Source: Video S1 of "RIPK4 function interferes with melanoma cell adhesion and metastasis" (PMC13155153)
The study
The authors use CRISPR/Cas9 to disrupt RIPK4 in the human melanoma lines A375 and WM266.4, and compare the shape, adhesion and movement of these cells with those of control cells.

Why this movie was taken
It shows the control for the 3D migration experiments. The cells are A375 negative-control cells, which received a non-targeting guide RNA and keep RIPK4. They are spread through a bovine collagen I gel (1.5 mg/mL); the caption mentions no drug. There is one panel, in transmitted light (integrated modulation contrast, 20x objective), with no fluorescent marker. According to the methods, Z-stacks with 8 µm steps were taken every 5 min, starting about 1 h after seeding, and combined as maximum projections, so cells at different depths can appear together. The printed clock (h:min:s) runs from 00:00:00 to 06:00:00 over 73 frames. The scale bar has no printed length.

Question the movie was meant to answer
What shapes and surface protrusions do control melanoma cells have inside a collagen gel, and how, if at all, do they move over 6 h?

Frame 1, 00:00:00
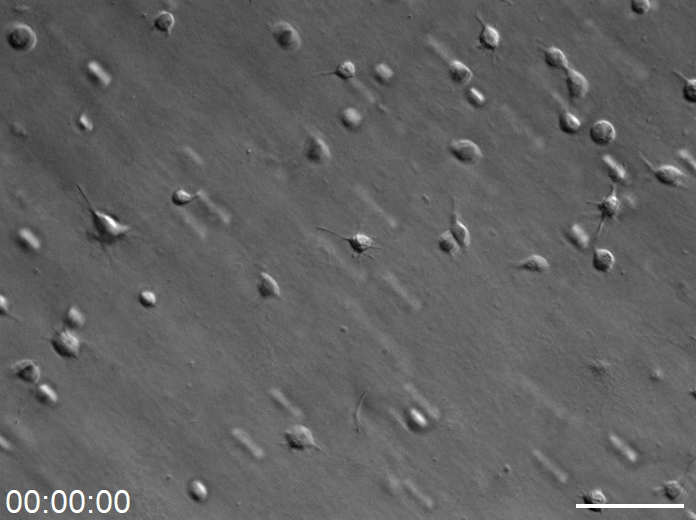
These A375 melanoma cells are suspended in a mesh of collagen I fibres, and because they received a non-targeting guide they still have RIPK4, so they show the baseline behaviour against which knockout cells will be judged. In other work, melanoma cells in such gels push out actin-based protrusions, grip fibres through integrins such as α2β1, and pull themselves along with actomyosin contraction (elongated, mesenchymal movement). They can also stay rounded and squeeze through pores with blebs and little adhesion (amoeboid movement). The movie asks which shapes and protrusions control cells use here, and whether these lead to displacement.

About an hour after seeding, the population is caught early in engaging the matrix, and unevenly so. Many cells are still round and smooth, as expected soon after being detached and embedded. Others have already broken symmetry: some are teardrop-shaped with a single tapering process, and a few are star-shaped, with several thin spikes around a compact body and one process much longer than the rest. These processes probably probe and hold collagen fibres, but neither fibres nor adhesions are resolved. One frame cannot separate an advancing protrusion from a trailing tail. The blurred streaks are probably cells at other depths, so apparent contacts in the projection may not be real.

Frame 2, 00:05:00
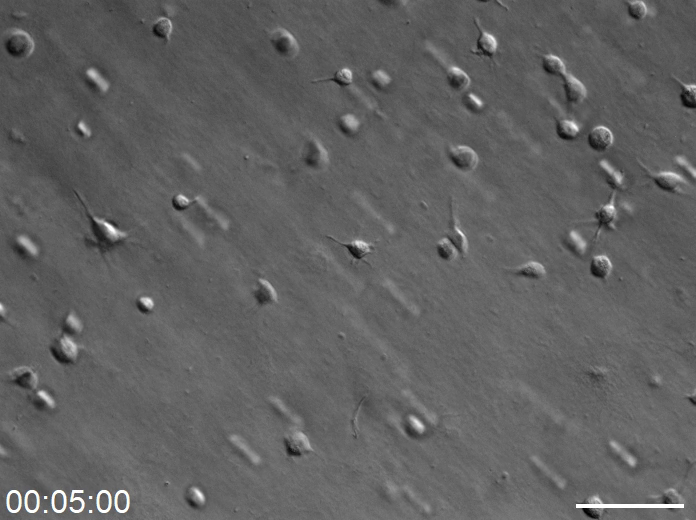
In these five minutes the cells remodel their protrusions without clearly travelling. Nearly every cell and speck of debris shifts together, so the gel or stage has drifted and this common shift is not migration.

Relative to that drift, individual processes move in opposite directions. The star-shaped cell near the middle of the field pulls in its longest process by roughly half a body width, while its body stays put. In the spindle-shaped cell pressed against a round neighbour, the long process seems to lengthen instead. The star-shaped cell to its right rearranges its short spikes and gains a stubby foot, and an oval cell above becomes rounder.

Such fast turnover probably reflects local actin assembly competing with retrograde flow and myosin contraction: processes that grip collagen poorly are withdrawn, and better-anchored ones persist. A process tilting out of focus could mimic some of these length changes. Smooth round cells remain round, so the population is still unevenly engaged with the matrix.

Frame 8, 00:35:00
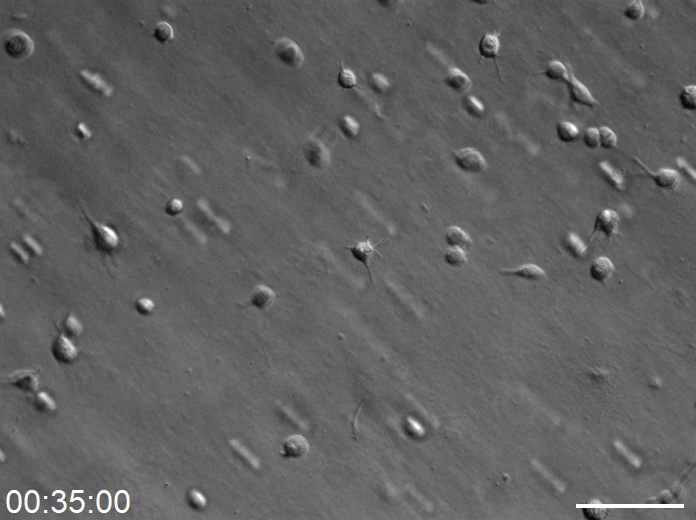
One control cell divides in this interval. The large round cell at upper right contains small dark clumps up to 00:15, possibly condensed chromosomes, and by 00:20 it is two smaller, touching daughters that stay rounded. I earlier grouped smooth round cells as not yet engaged with the matrix, but at least this one was round because it was in mitosis.

Elsewhere, most cells change direction more than they travel. The spindle-shaped cell withdraws its long process within about 15 min and rounds up, its body shifting slightly toward where the process had been, so the extension did not last. The central star-shaped cell loses its old long process and extends a new one on the opposite side by 00:35; a cell near the top makes a similar switch. This suggests that actin assembly moves to new sites after weakly held protrusions contract. By contrast, the lower cell of the upper-right pair elongates and sharpens away from its partner, still joined by a narrow neck. Net displacement remains small, although one smooth oval cell near the top shifts by nearly half its width relative to the drift.

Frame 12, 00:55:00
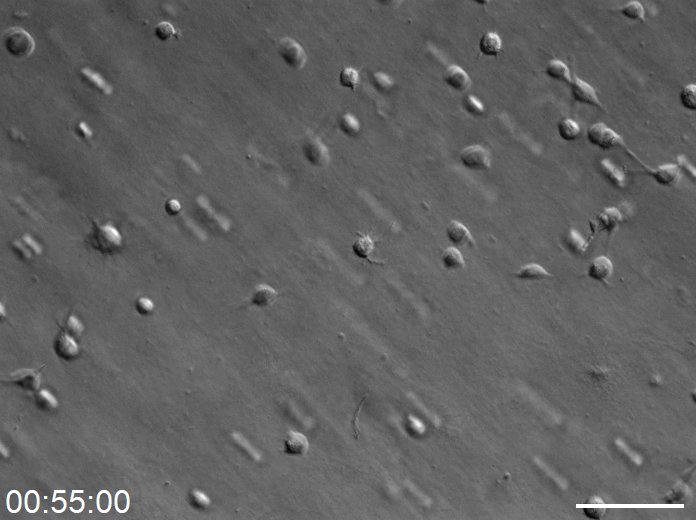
The newly divided cells are now leaving their mitotic rounded shape: about 30 min after division, the right-hand daughter becomes pointed. By 00:45 a thin process bridges the gap between it and the cell to its lower right, which already had a process aimed that way. The bridge stays to 00:55, but real contact and tension are unproven in a depth projection.

Most other cells still exchange protrusions without travelling. The large star-shaped cell on the left loses its long process by 00:50 and keeps short spikes, and a cell near the top also loses its long process. The solitary spindle cell shortens its tail and sharpens its opposite end, with its body barely moving relative to the drift, so polarity is changing faster than the cell translocates.

Beside the upper cell at right, a lumpy, beaded mass appears abruptly by 00:45 along its former straight process. Contraction-driven blebbing is likely, though fragmentation or early death is possible.

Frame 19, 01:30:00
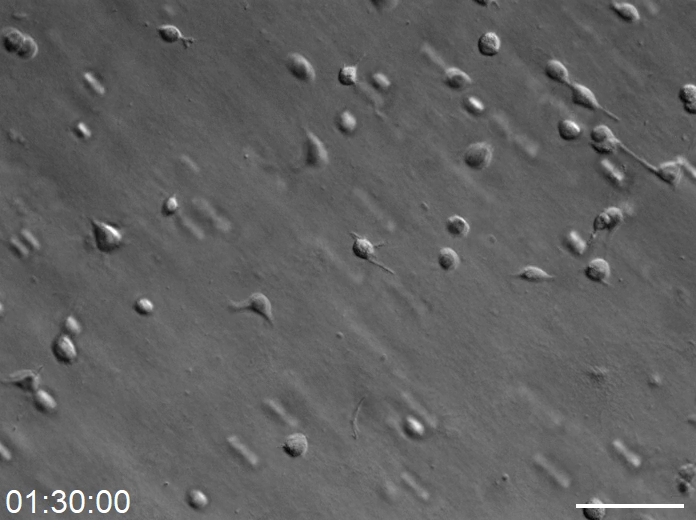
Proliferation and matrix engagement run side by side here. The large round cell at upper left elongates by 01:10 and is two touching lobes by 01:20; a round cell at the right edge also becomes two-lobed. Both are probably divisions, further evidence that some smooth round cells were mitotic rather than slow to engage.

Other cells become more polarized. The central star-shaped cell keeps a few short side spikes while one process lengthens steadily, as if a better-anchored protrusion is winning. The cell to its lower left bends between two growing arms by 01:10, probably gripping collagen at two sites. An oval cell near the top becomes teardrop-shaped, and the left star-shaped cell becomes angular. Rounding also continues: the upper cell of the central-right pair retracts its process by 01:10.

The bridge to the dividing pair persists and looks thicker, consistent with a stable attachment. The beaded mass draws closer to its cell, favouring contraction over fragmentation without excluding injury.

Most bodies barely travel, but the smooth oval cell farther up has now moved about one body width from its starting place without a clear long process. This could be low-adhesion movement, although it runs along the line in which out-of-focus cells smear, so some of it may be a change in depth.

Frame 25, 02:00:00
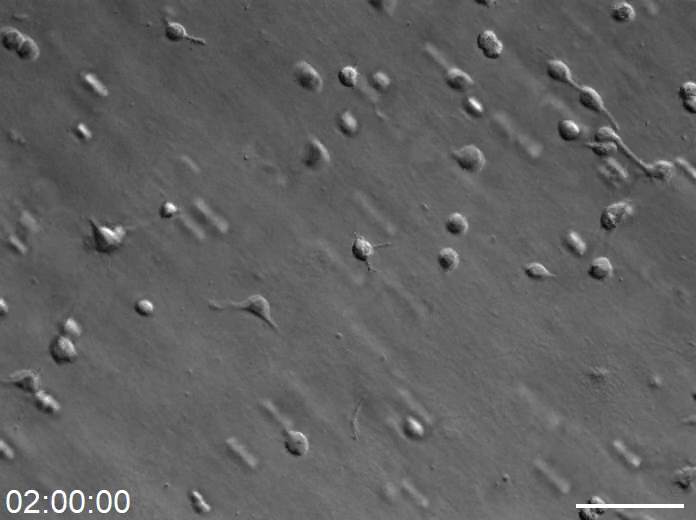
Cell division continues while the best-supported protrusions link cells or pull on them. Three more cells become two-lobed: one at lower left beside the angular cell by 01:40, one near the bottom edge by 01:45, and a round cell near the top at 02:00. Their rounding was thus probably mitotic.

At upper right, the lower cell of the pair extends its process, which bends onto the bridge at the divided cells by about 01:45 and stays there. Meanwhile the bridge's far cell becomes rounder and its body shifts toward the daughters by roughly a quarter of a body width, as expected if actomyosin shortens an anchored process. The lower daughter grows a point on its opposite side.

Elsewhere, the bent cell's arm lengthens with little body movement, and an oval cell becomes teardrop-shaped. The central star-shaped cell's long process shrinks from about 01:50 while a side process lengthens, so my suggestion that the long protrusion was winning was wrong. The blebbing cell becomes compact but rough; injury remains possible.

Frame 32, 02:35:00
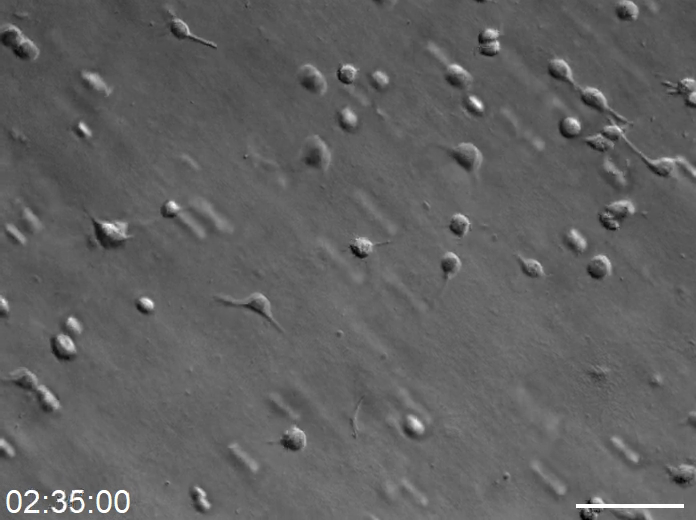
Several round cells are breaking symmetry, so matrix engagement is still spreading three and a half hours or so after seeding. Of the two round neighbours right of centre, the lower grows a tapering tail from about 02:05. The upper, which is the earlier spindle-shaped cell that rounded up, turns angular and sprouts fine spikes by 02:20 to 02:25, one of which soon shortens again, so a rounded cell can resume probing. Near the right edge, the two-lobed cell puts out a cluster of finger-like protrusions by 02:20, probably renewed actin-driven probing as a daughter respreads after mitosis. Near the top, a deepening cleft supports the division I inferred.

Polarity is easily reversed in some cells and stable in others. The small spindle cell below the blebbing cell loses its point by about 02:20 and tapers on the opposite side by 02:35, and the central star-shaped cell keeps only one clear process. By contrast, the tailed cell near the top left steadily lengthens the same process, as expected if its tip holds collagen well.

At upper right, the bridge persists but thins, and its far cell makes no further advance, so the earlier pull was brief. The blebbing cell now has a distinct rough lobe; fragmentation is plausible again.

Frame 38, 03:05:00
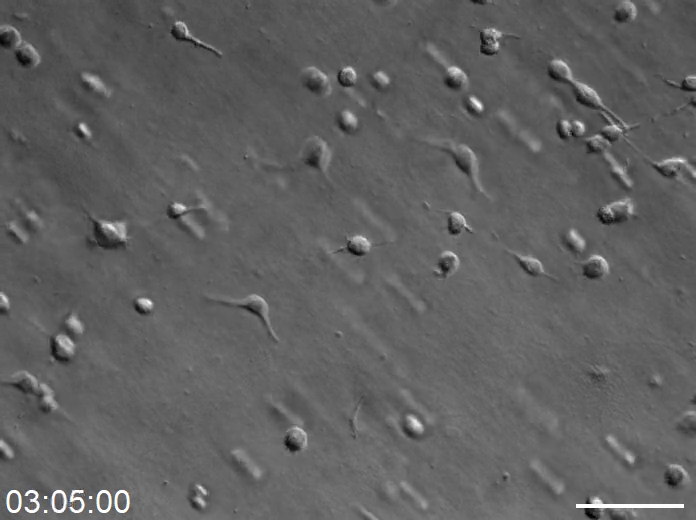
Several control cells now hold protrusions at both ends, a bipolar state in which opposing traction could stretch the cell without moving it. The large rounded cell right of centre has a long tail and an opposite arm by 02:45, and both become more distinct by 03:05. The small spindle cell becomes pointed at both ends by 02:50, and the central star-shaped cell regains a second process, while all three bodies stay nearly in place.

Turnover still limits which arms last. The bent cell pulls in its lower arm by 02:45, then regrows it by 03:05, probably through contraction followed by renewed actin assembly. The lower of the two round neighbours starts losing its tail around 02:45, leaving a curled knob by about 03:00, so its symmetry breaking was not lasting engagement. The tailed cell near the top left is an exception: its single process keeps lengthening.

The round cell beside the bridged daughters is two-lobed by 03:00, five minutes after looking single, almost certainly a division. At the bridge, the strand is thinner and the far cell more angular. From 02:45 a beaded process also reaches toward the daughters from the two-lobed cell at the right edge, and by 03:05 a process on their side points back at it. The blebbing cell stays rough but intact, which weakens the case for fragmentation.

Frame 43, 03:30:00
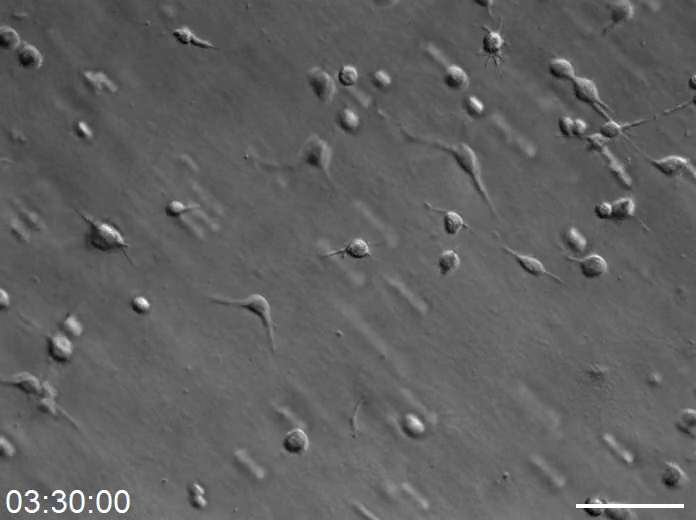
Bipolar stretching now becomes more common, but still gives little travel. The left star-shaped cell trades several short spikes for two opposite points by about 03:20, becoming spindle-like. The large cell right of centre lengthens at both ends, probably because actin-driven extension continues where opposite arms hold collagen. The central star-shaped cell again loses one of its two processes, so its bipolar state did not last. Two round cells near the top become tapered, so cells are still breaking symmetry.

The tailed cell near the top left changes differently: from about 03:15 its process thickens and its body elongates into it, probably the start of a pull toward a well-held tip.

At upper right, the beaded process from the right-edge cell and the process beside the daughters now almost meet, so the strand between them is probably two cells reaching toward each other, perhaps along a shared fibre.

The blebbing cell resolves into a small round body beside an angular one, which sends out a thin process by 03:25. Such active extension argues against dying, though the small body may be a fragment or a neighbour.

Near the top, the two-lobed cell becomes one round body bristling with fine spikes by 03:25, so the division I inferred there is less certain, unless one daughter is hidden behind the other.

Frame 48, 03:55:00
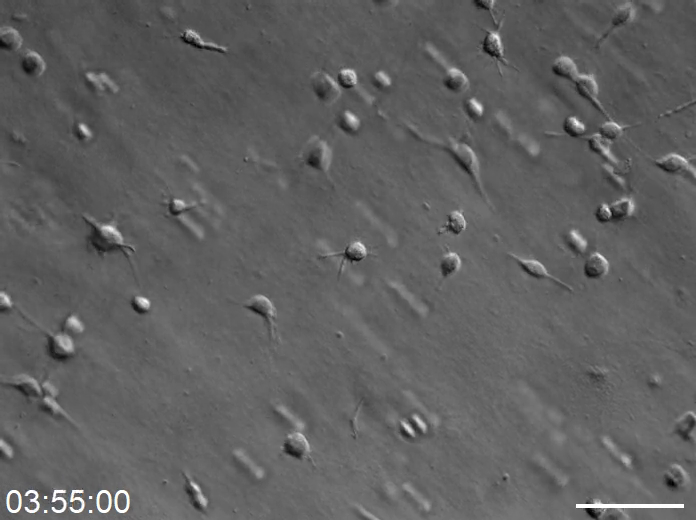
Anchorage is being renegotiated, while some daughter cells part. The bent cell steadily withdraws its left arm from about 03:35 and ends as a compact body with one main arm. The body does not follow the retracting arm, so that arm probably lost its grip instead of pulling the cell. The upper of the two round neighbours loses its long process by 03:35, then pushes out a short one on the right and, by 03:45, a beaded one at lower left that soon shortens: probing without durable adhesion. The lower regrows a thin tail by 03:50.

Growth continues elsewhere. The left cell, recently spindle-like, extends a long, thin process toward a round cell below, and the central star-shaped cell regains several processes.

A round cell near the bottom, right of centre, becomes two parallel bodies at 03:45, almost certainly a division. The upper-left daughters, touching until about 03:30, have a clear gap by 03:45. Near the bottom edge, one daughter of the earlier two-lobed cell sends a process away from its sister, consistent with respreading.

The smooth oval cell near the top comes up against the rounded neighbour on its path and slows; they overlap in projection, so contact is unproven.

At upper right, the beaded strand has a gap from 03:35, which widens as the daughters' side shortens, so retraction is likelier than defocus. The two-lobed cell beside it now looks nearly single, probably because its daughters overlap.

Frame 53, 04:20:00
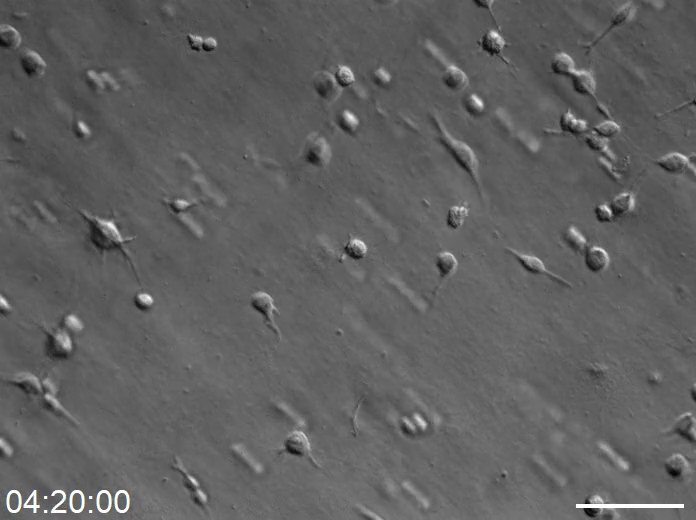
The control cells keep swapping one anchor for another, and one cell now moves into its own process. Near the top left, the tailed cell becomes two touching bodies by 04:10 to 04:20: a round front body swells where the process had been, while the rear body is smaller than before. Because it did not round up first, division is unlikely; its contents, perhaps including the nucleus, are probably being driven forward through a narrow gap. Fragmentation remains possible.

Elsewhere retraction dominates. The large bipolar cell right of centre loses its long, bent arm between 04:05 and 04:10. A faint strand stays where the arm had been while a straighter arm rises at a steeper angle, so the old arm probably lost its grip or broke off, leaving a remnant. The body realigns without travelling. The central star-shaped cell withdraws its processes by about 04:15 and becomes round with short bristles. The upper of the two round neighbours shifts its rough protrusions to the opposite side, while the lower keeps lengthening its tail.

Near the bottom edge, the sister cells point processes away from each other. The cell beside the bridged daughters looks single and spiky at 04:05 but is two-lobed again by 04:15, consistent with overlapping daughters. The left cell's process straightens and thickens, suggesting better anchorage.

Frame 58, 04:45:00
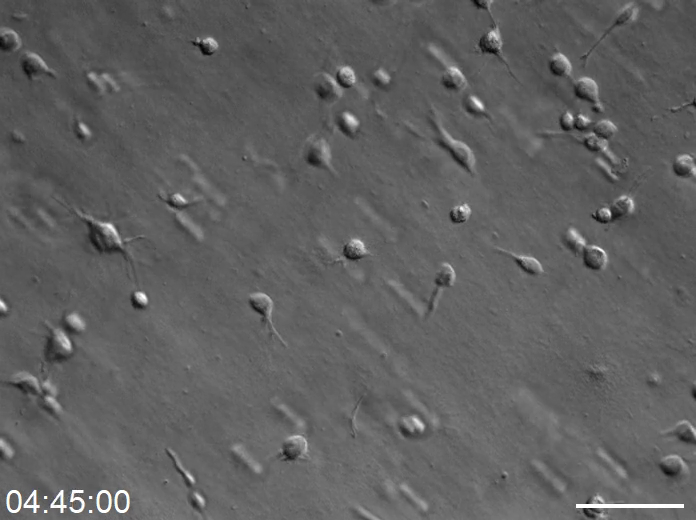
One link fails here, and two cells travel. At upper right, the thinned bridge to the daughters disappears between 04:20 and 04:25. In the same five minutes its far cell changes from spindle-shaped to round and ends about half a body width farther from them. This fits sudden loss of an anchor that had kept the cell stretched, although active retraction could look the same.

Near the top left, the two-bodied cell becomes one body by 04:35, at the former front position, with a small knob behind. Its mass has thus moved forward into the process, more than a body width from where it was when that process was longest, which favours squeezing through a gap over division or fragmentation. The lower of the two round neighbours moves toward its tail, by about half a body width relative to the drift. Its tail shortens and thickens while the far end stays roughly in place, as expected if actomyosin pulls the body along a well-anchored process.

Both bipolar cells right of centre become one-sided. The large one withdraws its lower arm by 04:35 to 04:40. The small spindle cell loses its lower-right arm by 04:45 while its opposite arm lengthens, yet neither body travels clearly. The neck joining the upper-right pair disappears, and the lower cell's process shrinks to a small knob. Near the bottom edge, the sister cells are apart by 04:30. Beside the former bridge, the lumpy cell is two smooth bodies, strengthening the case for division there.

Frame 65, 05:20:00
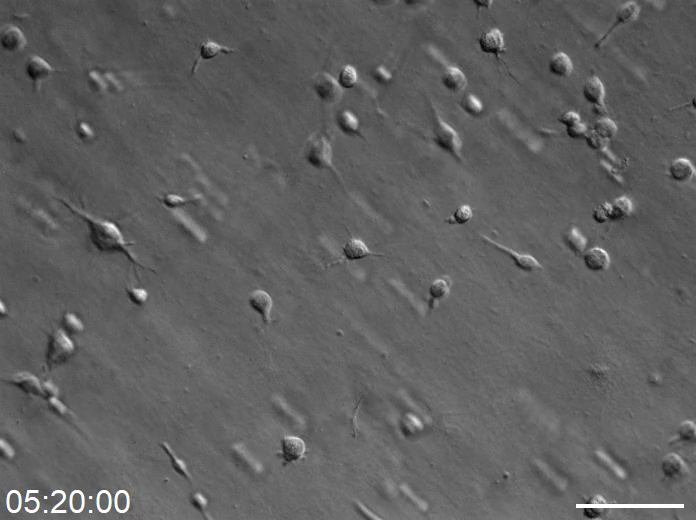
Translocation becomes clearer here, and it comes in steps. The lower of the two round neighbours stays almost still until 05:00, is pinched into two lobes along its arm at 05:05, and by 05:10 is one rounded body about two-thirds of a body width farther on, with a faint remnant behind; it then pauses. This brief hourglass shape, like the top-left cell's, suggests that the body is driven through a narrow gap into its leading process. In other tumour cells in random collagen networks, deforming and moving the nucleus depends on actomyosin contraction (PMC9110550); here neither nucleus nor myosin is labelled. The large cell right of centre also travels: its lower end turns blunt around 04:55, its body shifts most of a body width toward the upper arm, and a lower point reappears. Release of the rear grip probably allowed that movement.

Elsewhere, protrusion and travel remain uncoupled. The bent cell withdraws its main arm by about 05:10 with its body in place, suggesting lost anchorage. The small spindle cell lengthens its upper arm and regains an opposite point, while the central star-shaped cell and a compact cell near the top left sprout new processes.

The two bodies of the lumpy cell beside the daughters shift around each other, so they overlap around 05:00 to 05:10 and lie side by side again by 05:20. That fits two daughter cells better than blebbing.

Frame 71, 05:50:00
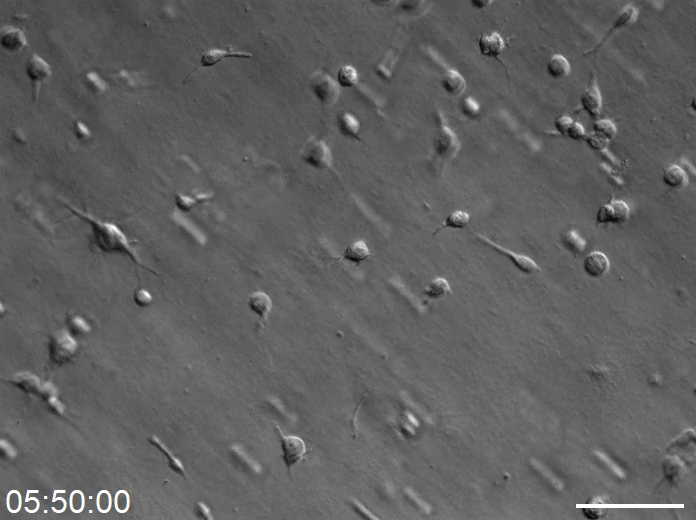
Polarity is still being rebuilt faster than it is used for travel, and the earlier stepwise advance does not continue. The lower of the two round neighbours loses its tail by about 05:35 and stays put, leaving only short spikes, so its traction was temporary. The large cell right of centre likewise shortens its upper arm and rounds up, while the central star-shaped cell keeps mainly one short process.

New protrusions replace these. A bristly cell near the bottom grows a process opposite its bristles from about 05:35, and the compact cell near the top left lengthens and thickens one arm, probably through sustained actin assembly along an anchored process. At upper right, the lower cell of the former pair shifts about half a body width toward the bridged daughters and sharpens at its opposite end by 05:50. That point could be a tail drawn out behind the body or a new protrusion. The left cell holds its bipolar shape, suggesting balanced anchorage.

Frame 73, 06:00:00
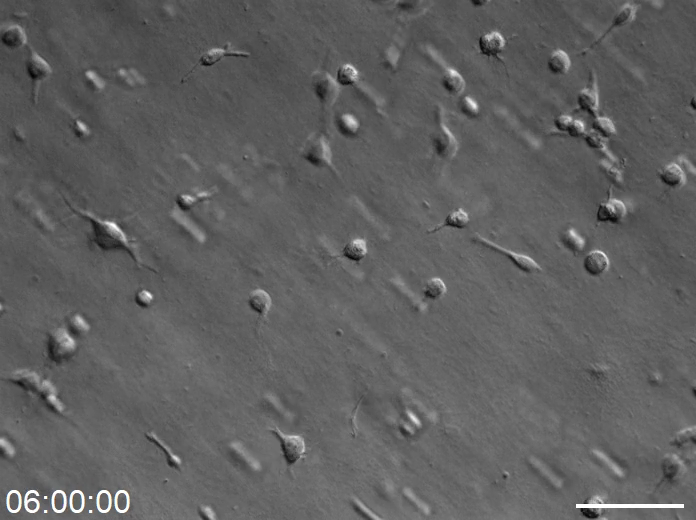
The control cells end as they have mostly behaved, remodelling their anchors with little travel. The left bipolar cell keeps both main arms, but the thin strand running toward the round cell below is gone by 06:00, so that side branch was probably weakly held, although it could have left focus. The cell beside the tip of the small spindle cell's long arm straightens and extends its lower-left process, while the spiky cell below it becomes rounder and smoother. A cell at top left grows a point opposite its tail, and the formerly blebbing cell lengthens a process toward the bridged daughters, probably through fresh actin assembly.

At upper right, the lower cell of the former pair rounds slightly as its point narrows, still fitting either a drawn-out tail or a new protrusion.

Over six hours, these RIPK4-retaining cells mix round, bipolar and star-like shapes, with rapid protrusion turnover and several divisions. Most bodies end near where they began, while a few move in steps along a process and one smooth oval cell shifts without one. Without the knockout movie, RIPK4's contribution cannot be judged.

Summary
RIPK4-retaining A375 cells extend processes into collagen, probably by actin assembly, and withdraw those that hold poorly, probably by actomyosin contraction. Grip, actin and myosin are inferred, since none is labelled. At 00:00 round, teardrop and star-shaped cells coexist. Processes then appear, shrink or switch sides within 5–30 min. Some round cells were mitotic: clear divisions occur at upper right by 00:20, upper left by 01:20, near the bottom edge by 01:45 and beside the bridged daughters by 03:00, with others probable.

From about 02:45 several cells become bipolar, but opposing arms seldom last. Travel is uncommon. The tailed cell near the top left keeps one process growing from about 01:10, then moves into it, mainly between 03:10 and 04:35, ending nearly three body widths from its start. The lower of the two round neighbours advances along its tail from about 04:20 to 05:10, and the large cell right of centre moves toward one arm around 04:55. A smooth oval cell near the top shifts roughly two and a half body widths by 04:00, then stops beside a neighbour. At 06:00 the population is still mixed.

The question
The movie answers the shape question fairly clearly and the movement question partly. Control cells are round, teardrop, bipolar or star-shaped, with fine spikes, short bristles and long, sometimes branched processes (00:00, 03:05, 04:45, 06:00). Individual cells pass between these forms. Most bodies end within a body width of their starting place; a few move one to three body widths along a process, often in steps (03:10 to 05:20). This resembles intermittent mesenchymal pulling more than sustained migration. Rough, bleb-like surfaces occur. The oval cell, which shows no clear long process while it moves, is the only candidate for amoeboid travel; its path follows the line in which out-of-focus cells smear, so part may be vertical. Depth projection can also fake contacts. RIPK4's role cannot be judged from this movie alone.

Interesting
First, some daughters disperse after division, but only after two hours or more. The upper-left pair forms by 01:20 and parts around 03:40; the bottom-edge pair forms at 01:45, sends processes in opposite directions from about 03:50 and is apart by 04:30. The first upper-right pair still touches at 06:00, so separation is not automatic. A nuclear label and lineage tracking, with and without mitotic arrest, would test whether respreading starts movement.

Second, two cells pass through an hourglass stage while relocating: the top-left cell for about 25 min (04:05–04:30) and the lower round neighbour for under 10 min (around 05:05), each leaving a small remnant behind. Their nucleus or cytoplasm may be squeezing through a collagen pore; in other tumour cells nuclear passage through random collagen needs actomyosin contraction (PMC9110550). Confidence is moderate; image nucleus, membrane and fibres together, varying pore size or inhibiting myosin.

Third, the upper-right bridge forms by 00:45–00:50, precedes a brief pull by 02:00, thins, and is lost between 04:20 and 04:25, just as its far cell rounds and shifts about half a body width away. That timing suggests the bridge held the cell under tension. Confidence is moderate to low; use differently labelled cells, collagen reflection imaging and laser cutting of the bridge.

